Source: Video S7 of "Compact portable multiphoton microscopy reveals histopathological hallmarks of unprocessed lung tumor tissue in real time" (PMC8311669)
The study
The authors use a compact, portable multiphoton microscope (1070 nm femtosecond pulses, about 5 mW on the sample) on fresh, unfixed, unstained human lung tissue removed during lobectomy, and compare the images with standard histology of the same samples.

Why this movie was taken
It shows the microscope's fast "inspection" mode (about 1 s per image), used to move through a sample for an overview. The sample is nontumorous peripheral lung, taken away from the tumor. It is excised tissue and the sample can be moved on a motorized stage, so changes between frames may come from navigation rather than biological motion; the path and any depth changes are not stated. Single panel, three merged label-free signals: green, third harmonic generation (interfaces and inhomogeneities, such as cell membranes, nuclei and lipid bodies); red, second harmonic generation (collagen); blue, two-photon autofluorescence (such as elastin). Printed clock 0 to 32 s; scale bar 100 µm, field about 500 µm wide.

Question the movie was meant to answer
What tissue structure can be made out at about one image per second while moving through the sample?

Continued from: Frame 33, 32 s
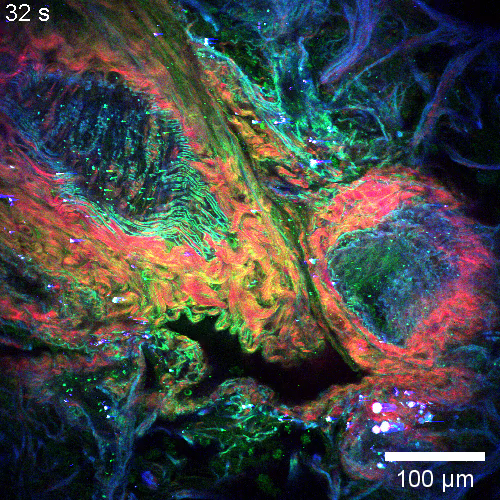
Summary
Alveolar septa work as a tethered network: elastin recoils with each breath, while collagen straightens and limits stretch. In this excised, unventilated lung the network is unloaded, and no growth, migration or remodelling was detected over 32 s; the changes fit stage travel, scan distortion and small depth shifts.

From 0 to 6 s, slack, curled septa surround irregular airspaces, with collagen SHG and elastin-like autofluorescence often running together. From 2 s, and abundantly at 8-24 s, smooth third harmonic rims enclose dark round or oval bodies from under 20 to about 170 µm wide. Several lie in airspaces without a fibrous wall, so they are probably trapped gas or droplets, though adipocytes are not excluded. While the stage rested (11-16 s, apart from one shift of about 25 µm at 13 s) none merged or drifted, and the two largest kept their diameters within about 1 µm.

From 19 s the path reaches denser connective tissue. By 24-32 s two collagen-coated bodies with collagen-poor cores lie side by side, probably vessel or airway walls in a bronchovascular bundle that septa would tether in life.

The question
The movie answers the question partly. At about one image per second, unstained tissue shows septa and their junctions (6-10 s), slack collagen and elastin-like fibres (0, 14 s), rounded bodies with sharp interfaces (8, 18 s) and layered, collagen-coated walls (24-32 s). Structures can be followed from image to image, so an overview of the architecture works.

Identity is less secure. Artery and airway, gas and fat, and individual cell types remain unresolved; cell-like rings about 10 µm wide are visible at 24-27 s, but their nuclei are not clear, and they are small for human alveolar macrophages (about 18 µm [PMC1459188]), so blood cells are possible. Travel during a scan stretches shapes by tens of micrometres, so dimensions are most reliable at rest (11-12, 14-16 and 26 s). The movie contains no histology for confirmation.

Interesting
1. Rounded bodies indent or flatten against fibres and one another without merging (9-18 s). They could be gas bubbles stabilised by residual surfactant, or fat. Confidence in gas is moderate. Degassing the sample under vacuum should remove bubbles but not adipocytes; a neutral-lipid stain would test for fat.

2. Wavy autofluorescent and third harmonic layers line the collagen-coated bodies (25-32 s). They may be elastic laminae, which give paired third harmonic and autofluorescent lines in rat aorta [PMC3225396], or smooth muscle folded after pressure was lost. Teeth in the first lining are present at rest, and neighbouring tissue does not share the waves, so jitter is not their cause. Confidence is moderate for a vessel or airway wall, low for which. Stationary depth stacks before and after pressurising, then elastin and smooth-muscle actin staining of the same site, would test this.

3. Grains that saturate all three signals cluster in connective tissue beside these walls (19-32 s), some appearing as discs about 10 µm wide. Saturated, broad white emission is used to identify carbon particles under femtosecond pulses [PMC10193698], so inhaled carbon is a good candidate, perhaps inside macrophages, but lipofuscin is not excluded. Confidence is moderate for pigment, low for its composition, and saturation hides the grains' shape. Lower laser power, emission spectra and CD68 staining with bright-field histology would distinguish these.

